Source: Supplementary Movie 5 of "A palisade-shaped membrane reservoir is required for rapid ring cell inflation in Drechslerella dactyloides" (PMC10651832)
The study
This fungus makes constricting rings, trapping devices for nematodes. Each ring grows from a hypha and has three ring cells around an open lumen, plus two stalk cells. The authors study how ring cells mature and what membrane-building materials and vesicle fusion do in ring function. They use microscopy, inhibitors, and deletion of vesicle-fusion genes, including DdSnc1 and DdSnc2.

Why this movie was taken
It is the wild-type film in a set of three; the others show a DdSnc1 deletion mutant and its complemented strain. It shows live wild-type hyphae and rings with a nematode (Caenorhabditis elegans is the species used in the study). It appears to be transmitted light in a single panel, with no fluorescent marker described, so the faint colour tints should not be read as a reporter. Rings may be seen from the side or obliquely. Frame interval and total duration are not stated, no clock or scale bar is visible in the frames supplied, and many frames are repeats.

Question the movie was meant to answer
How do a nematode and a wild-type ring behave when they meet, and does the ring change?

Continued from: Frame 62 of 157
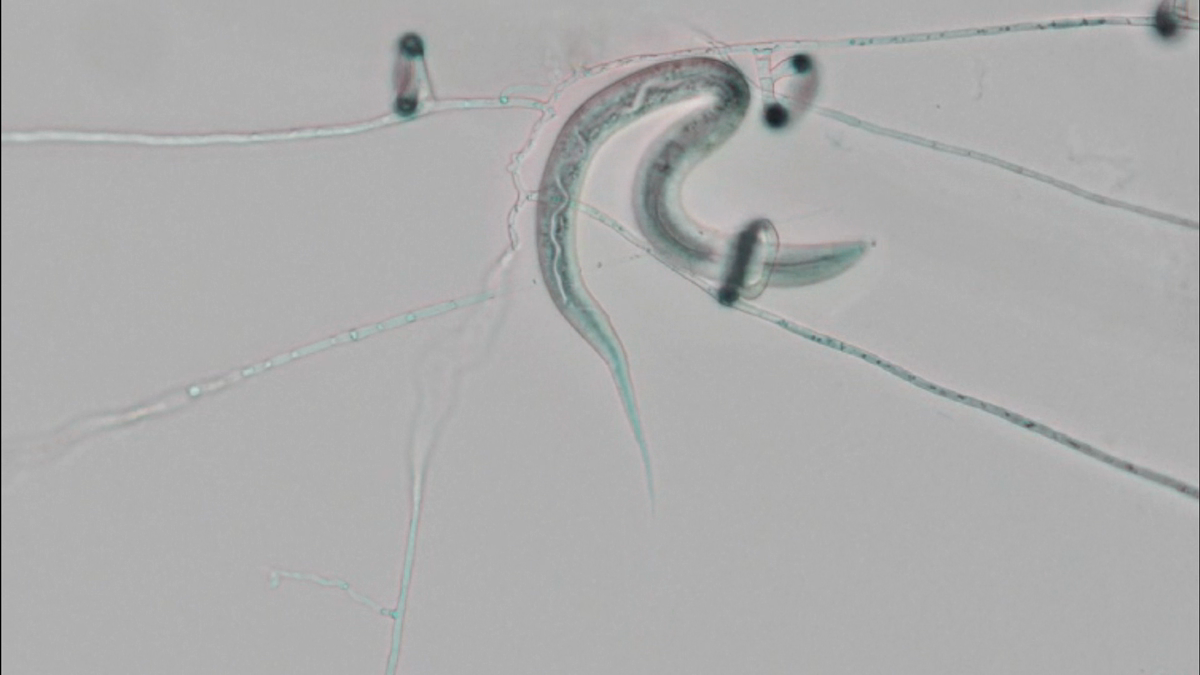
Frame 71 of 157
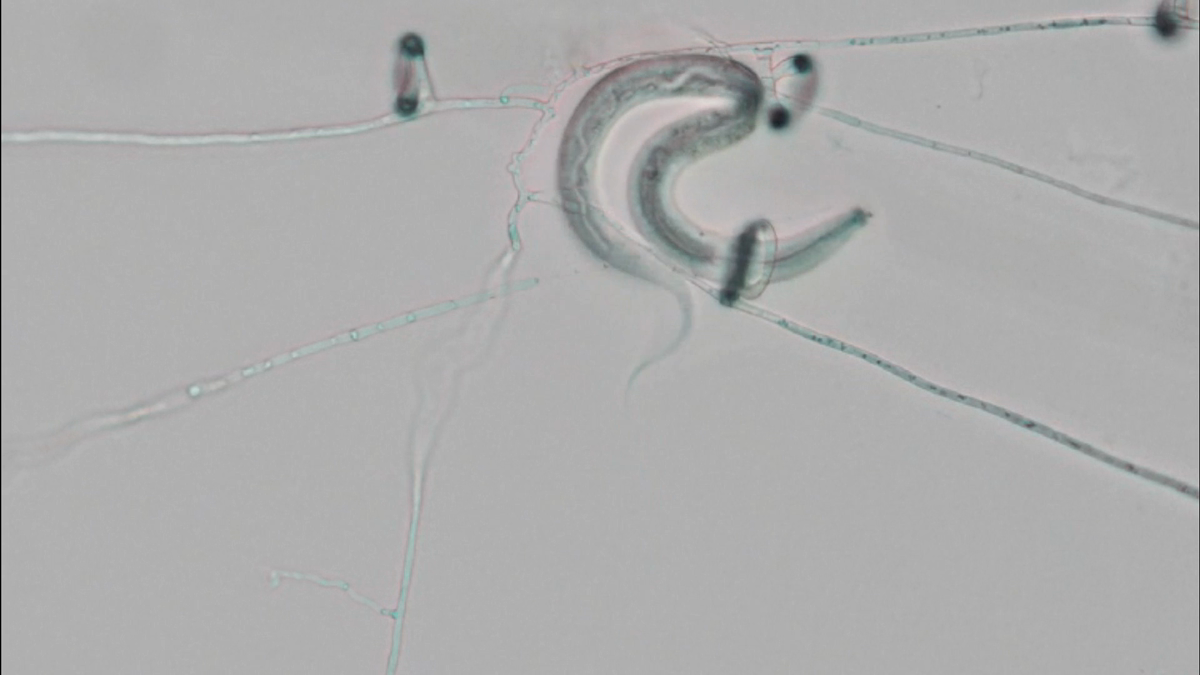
The nematode breaks its trunk pause with a rapid tail flexion and a fresh push from the rear, while its neck stays held. Its head first swings away from the hypha and back while the trunk barely moves. The tail then whips toward the trap and curls into an S, blurring as it leaves the focal plane, probably through strong, alternating body-wall muscle contraction in an escape effort.

The push does not clearly reach the head: the pharynx's probable rear bulb keeps its distance behind the ring and little or no extra head emerges. The load goes sideways instead. The arch's crest comes up against the neighbouring trap, whose dark near end is pushed aside and slightly out of focus, yet stays compact and dark. Pressure from outside a ring thus does not visibly inflate it here, which would fit a trigger on the inner face, though the push may be too weak. The head ends turned away from the hypha with its blunt, probably mouth-bearing tip in focus.

The holding ring's dark cells and outlines hardly change, despite this stronger struggle. Holding without demonstrable inflation therefore continues, and an active tail shows that the worm is not paralysed.

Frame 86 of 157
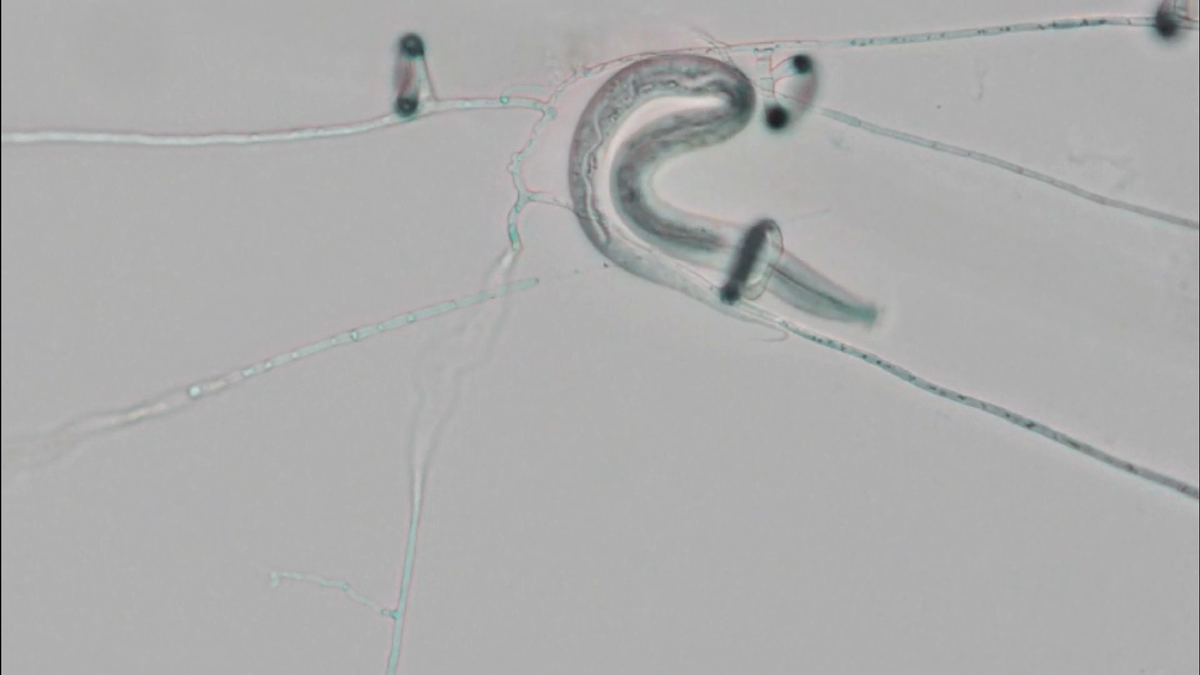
The nematode stops the strong push from the rear and changes posture, sweeping its tail and head around while its neck stays in the ring. The tail swings first and fast, uncurling from its S to lie along the hypha with its tip just past the ring's attachment, then stays there. The head follows in steps, from pointing away from the hypha to pointing toward it. Body-wall muscles at both ends are therefore still working.

Most of this is bending, but the neck may be creeping forward. The pharynx's probable rear bulb comes slightly nearer the ring as the bend it lies in shifts, and the head reaches a little farther beyond it, both close to the limit of what can be judged. Late on, the crest draws slightly back from the neighbouring trap, whose displaced end begins to return.

The ring tips slightly with the head, but its cells stay dense and similarly wide, and the neck is not visibly pinched. Repeated sideways loading has still produced no detectable inflation, so a snug, slightly yielding fit of the neck in the lumen remains the likely restraint.

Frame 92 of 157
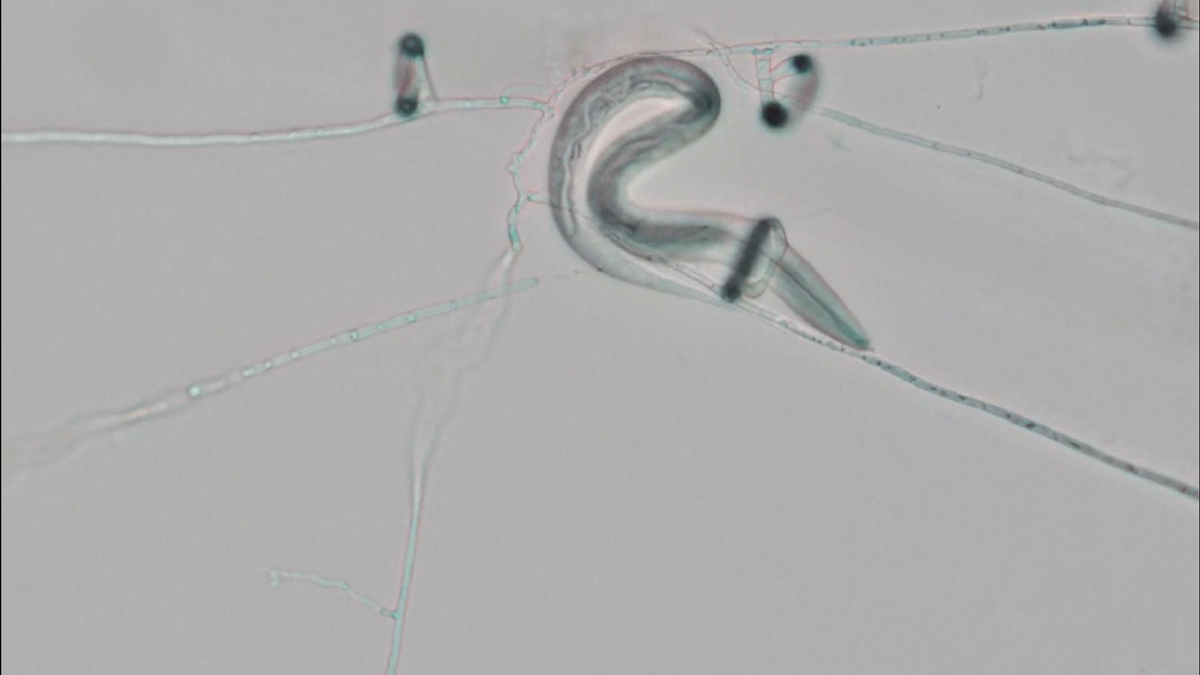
The nematode draws its arched trunk away from the neighbouring trap while its neck stays in the ring, without any sign of backing out. The head acts first, swinging quickly back to the hypha and coming into focus with its probable pharyngeal lumen sharp. It then holds nearly still before the trunk makes its larger shift: the crest backs off, the bend nearer the ring moves away from it, and the limb between them straightens. The tail tip also drops out of view beyond the ring's attachment, through loss of focus or by slipping behind the hypha.

This looks like a backward pull, but the neck says otherwise. The pharynx's probable rear bulb ends up slightly nearer the ring and the head is at least as long beyond it, so the body bend is being redistributed, perhaps with a little forward creep. Freed of the crest, the neighbouring trap's near end springs most of the way back, so its stalk was bent elastically and its cells did not swell.

The holding ring's cells stay narrow and dense; their band even looks slightly thinner as focus sharpens, supporting the view that its earlier broadening was optical rather than water uptake. Inflation is still not evident.

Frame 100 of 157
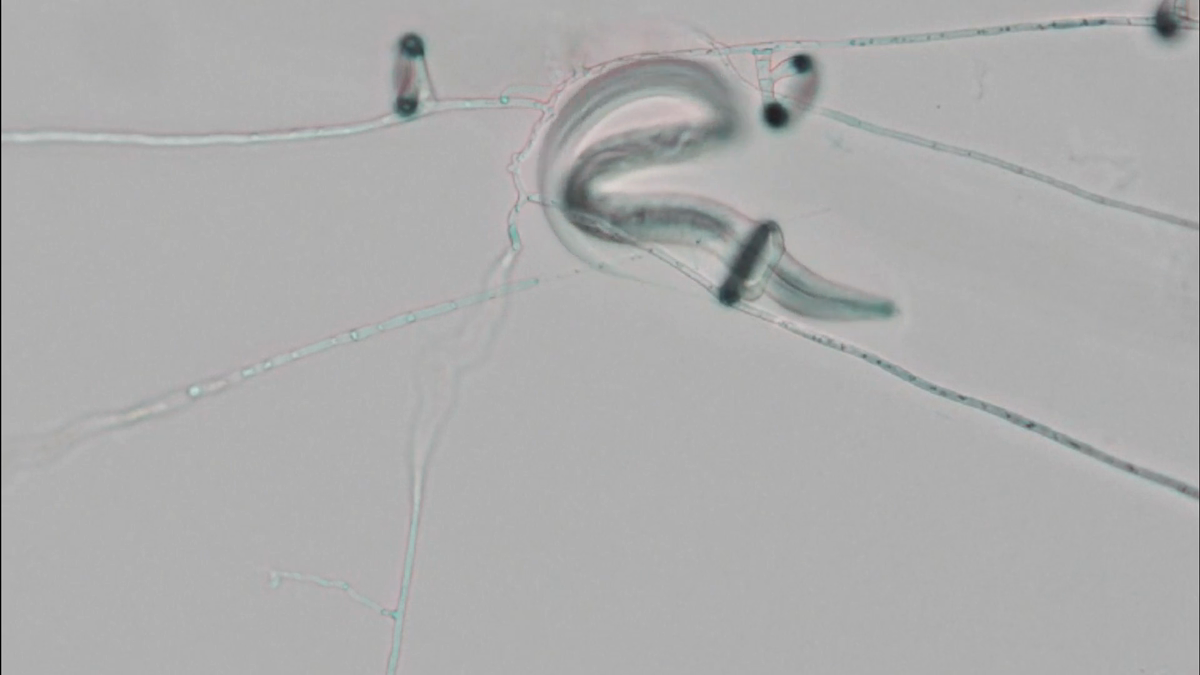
The nematode's trunk folds more tightly behind the ring, probably through renewed thrust from the rear combined with active bending, but its neck stays held. The head moves first: its tip flicks away from the hypha while its base stays put, then the whole head follows into a smooth curve along the probable pharyngeal lumen. Muscle beyond the ring is therefore still working.

Behind the ring, the nearer bend moves away from the trap and sharpens, and the crest then returns toward the neighbouring trap as it blurs. Gut-lumen kinks now show on the limb between crest and bend, and the tail end fades. Trunk advance around the crest would explain this, although rolling or lifting out of focus could too.

Little of that advance reaches the neck: the pharynx's probable rear bulb, now distinct as a dark transverse mark with granular gut behind it, keeps its distance from the ring, and the head gains no clear length past the rim. The ring cells stay narrow and dense. Inflation remains undetected despite this sustained struggle.

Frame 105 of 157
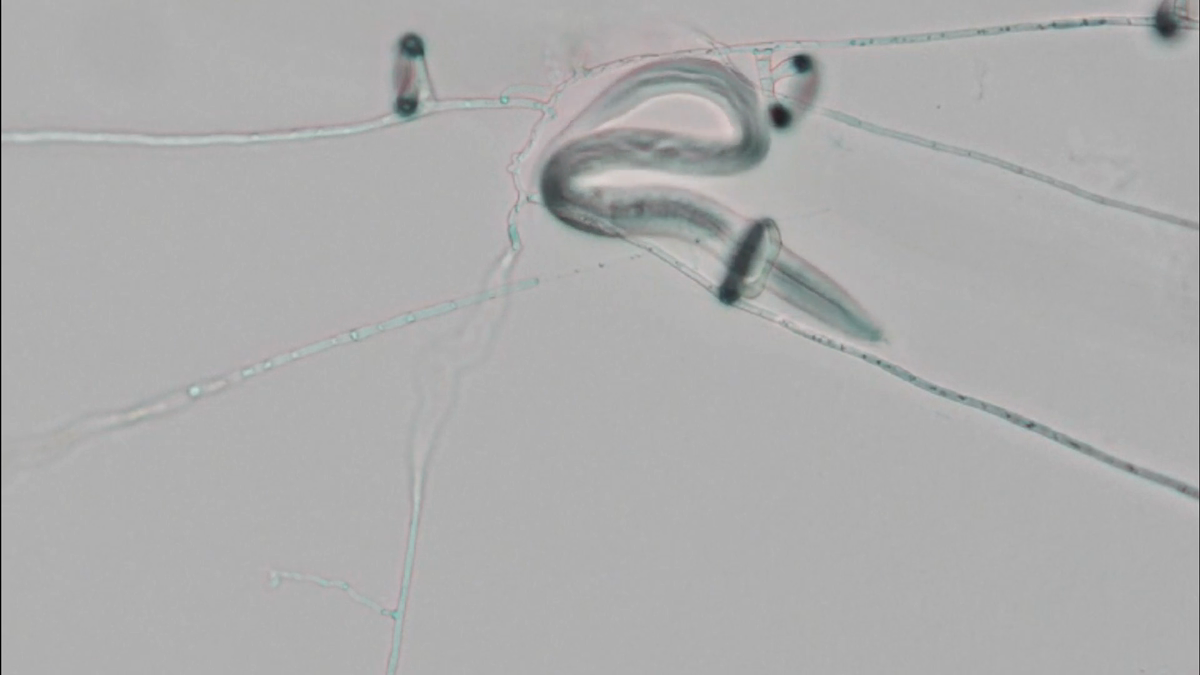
The nematode makes another quick push from the rear, but its neck still does not advance, so the trunk packs into a tighter S behind the ring. The tail, which had trailed faintly around the bend, draws forward first and fast until only its tapering part shows beside the trunk, although its tip may be hidden behind the body. The crest moves out and sharpens while the opposite bend bulges away. This favours real trunk advance over the rolling I offered as an alternative last time.

The crest presses against the neighbouring trap again and pushes its nearer end aside. That ring still shows no swelling, which would fit a trigger centred on the inner face.

Past the holding ring, the head swings toward the hypha and straightens along its probable pharyngeal lumen without lengthening. The pharynx's probable rear bulb keeps its place behind the trap. The ring cells remain narrow and dense and the open lumen still shows as a clear crescent beside the neck, so inflation is still undetected.

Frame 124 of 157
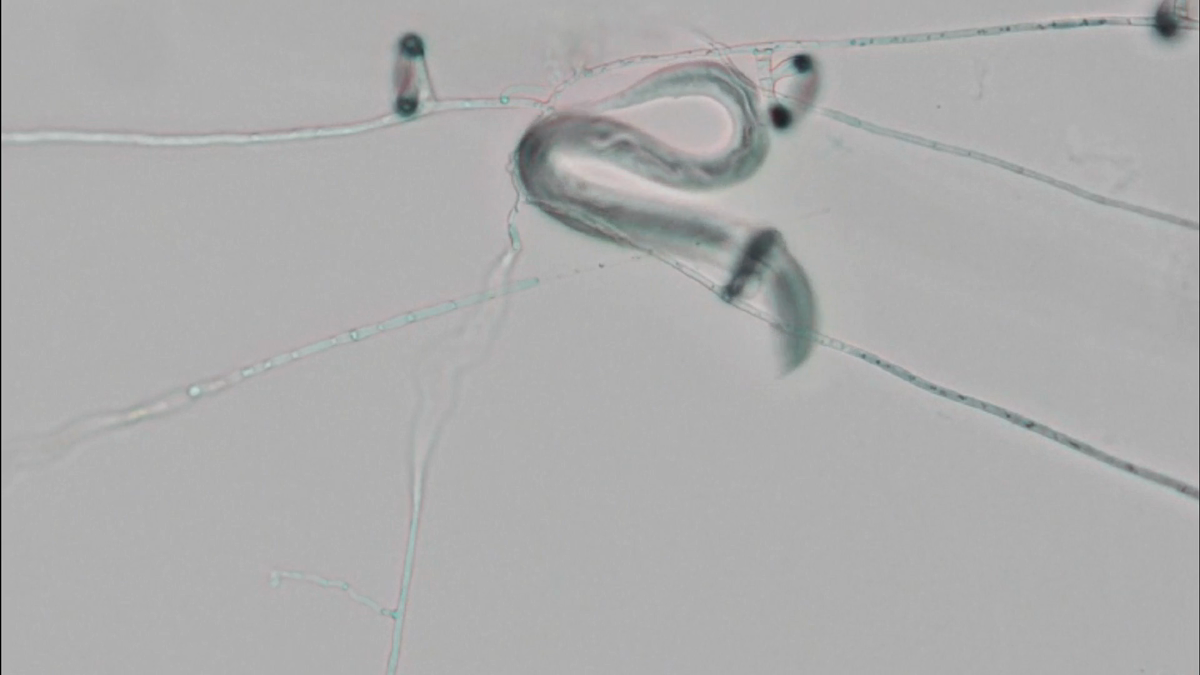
The holding ring very probably inflates, in the first abrupt change of its cells after a long uninflated hold. For most of the interval its dark band and thin outlines stay unchanged while the head curls steadily toward the hypha, until its tip reaches it, and the far trunk bend bulges outward. Then, in a single step between distinct images, the ring takes another form: the even dark band breaks into unequal segments, the dense knob at the attachment opens into dark edges around paler patches, a small clear lobe rounds up beside it, and the tall clear outline and the crescent of open lumen disappear. The neck now bends sharply just past the band.

Water uptake that dilutes the ring cells as they swell into the lumen would explain this, with stored membrane presumably added by vesicle fusion. The hypha beside them stays sharp, so a whole-field focus shift is unlikely, but the ring also leans over with the head, which tilts and blurs part of the view. At the same step the head bends hard across the hypha and the trunk straightens behind the trap. That violent flexion could be the trigger or a reaction to clamping; the two arrive together, so their order is unresolved.

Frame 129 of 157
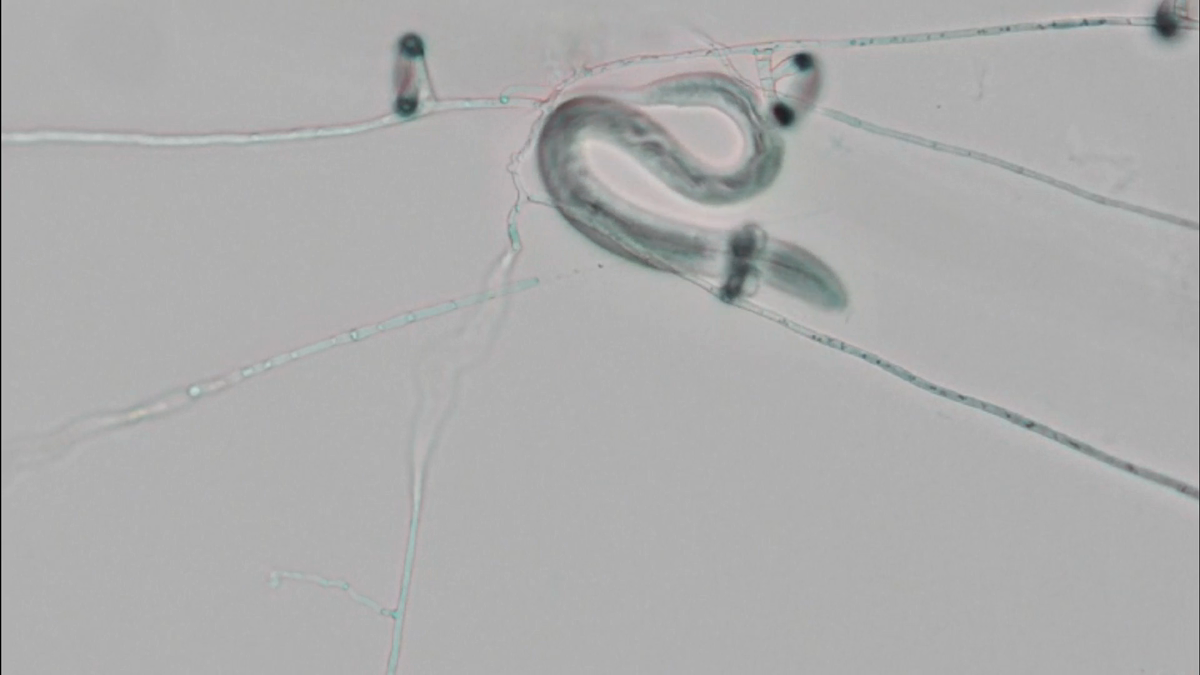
The ring is now clearly inflated and closed on the nematode's neck. Worm and ring first hold still, then the worm swings its head back away from the hypha and the far trunk bend opens into a rounder curve. The ring swings upright with it, but its earlier form does not return: the tall clear outline and the open crescent of lumen are gone, the even dark band has become a shorter one pinched into rounded segments, and clear, rounded lobes bulge beyond it with only a narrow gap between them. Tilting on the stalk would have recovered with the head, so the change belongs to the ring cells.

Swollen, diluted cells filling the lumen explain both the roundness and the clarity. In this species ring cells can triple in size within seconds, and a large vacuole can form within about 2.5 s after inflation (PMC9769606), which could make the lobes clear; no vacuole is identified here. The neighbouring traps keep compact dark ends.

The pharynx's probable rear bulb lies a little farther behind the ring than before, so the neck may have slipped back slightly as the trap closed. The head still bends, so the worm is alive.

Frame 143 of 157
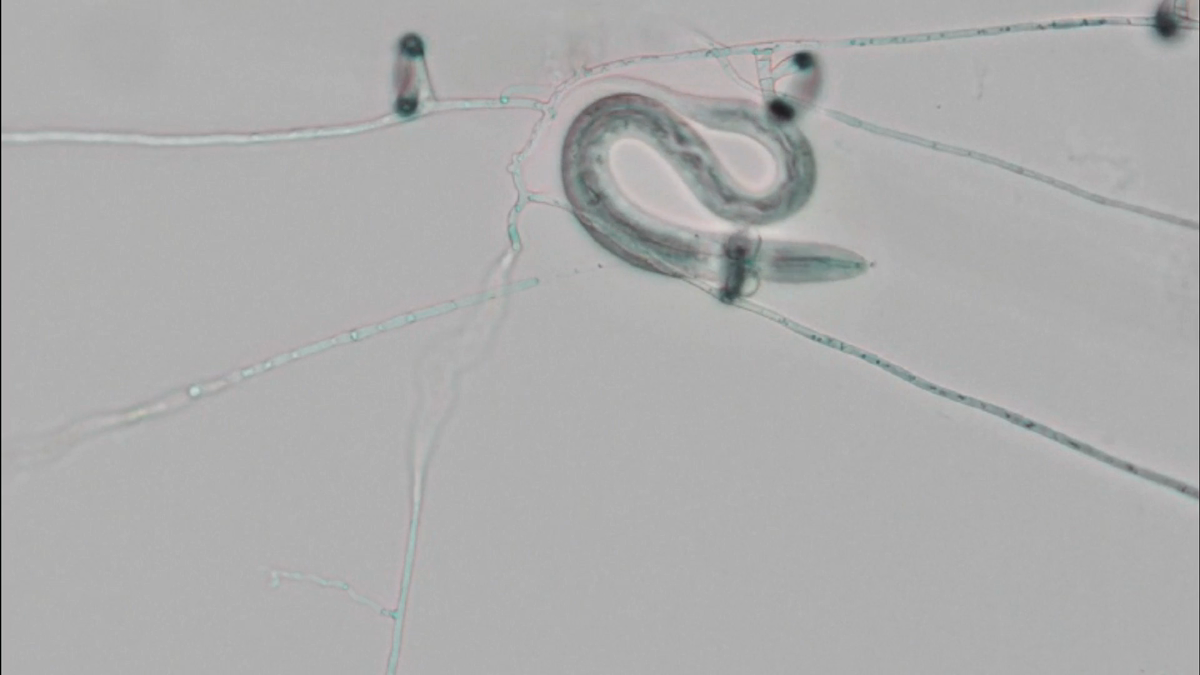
The nematode shifts its folded trunk toward the closed ring without moving its neck, so its effort is still lost as bending. The head moves first: it hesitates near the hypha, then quickly swings into line with the neck. Only at the end do both trunk bends move headward together, bringing the nearer loop down against the ring while the tail drags into a flatter line. Renewed forward thrust is likely, though redistribution of bends would look similar.

The tapered head comes into sharp focus with its probable pharyngeal lumen straight, which explains its slightly greater visible length. The pharynx's probable rear bulb hardly changes its distance behind the ring.

The ring's rounded segments and clear lobes persist through the swing and change in head tilt, so they are stable features of swollen ring cells and not an effect of viewing angle. No further swelling is evident, as expected once the lumen is filled by the neck. The worm's head and trunk muscles still work, so the clamp restrains it without having disabled it.

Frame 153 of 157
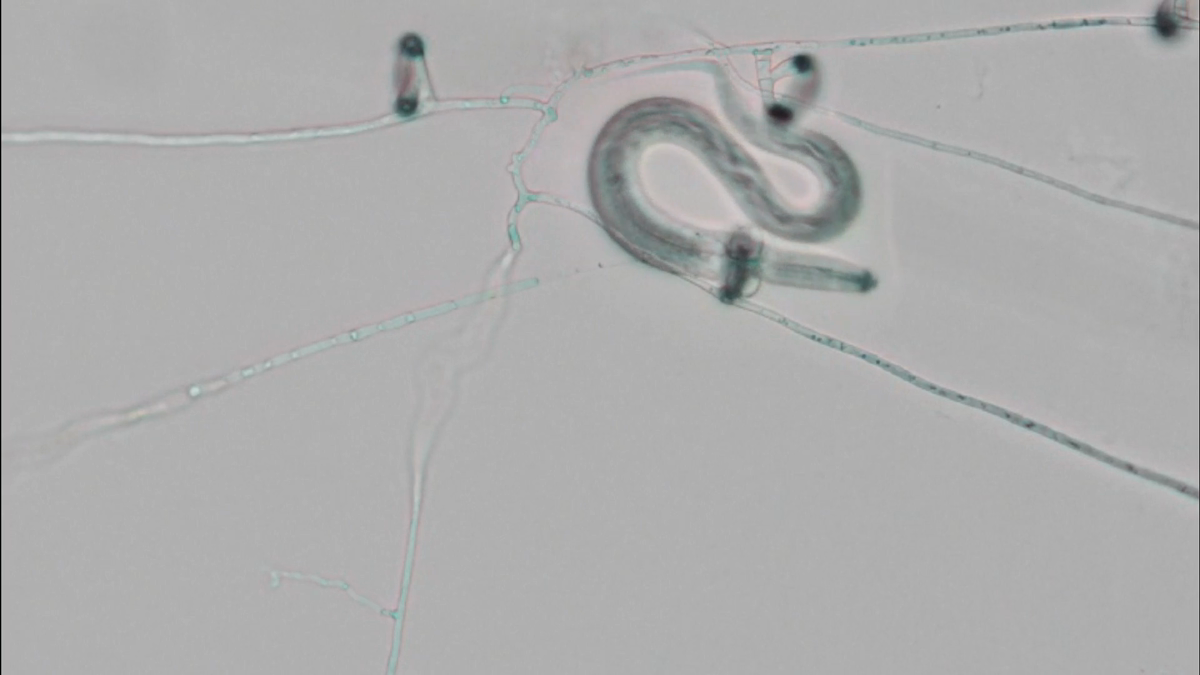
The nematode swings its folded trunk farther toward the head side of the ring, but its neck stays pinned, so the closed ring acts as a pivot the worm cannot pull through. The head moves first: after a pause it bends quickly toward the hypha and its tip darkens and blurs, probably by tilting out of focus, while the trunk shifts only slightly. After a second pause the trunk moves more, carrying both bends and the gut-lumen kinks together and sliding the loop past the ring to lie above the head. The faint tail lifts away from the trunk into a new bend near the hypha. Because bends and kinks travel together, this looks more like a sideways swing of the fold than the forward thrust I favoured last time.

The pharynx's probable rear bulb keeps its distance behind the ring even as the trunk swings, which shows how firmly the neck is held. The rounded segments and clear lobes keep their form, so the inflated state is stable under this load and no further swelling occurs. The worm is still moving, so restraint has not yet disabled it.

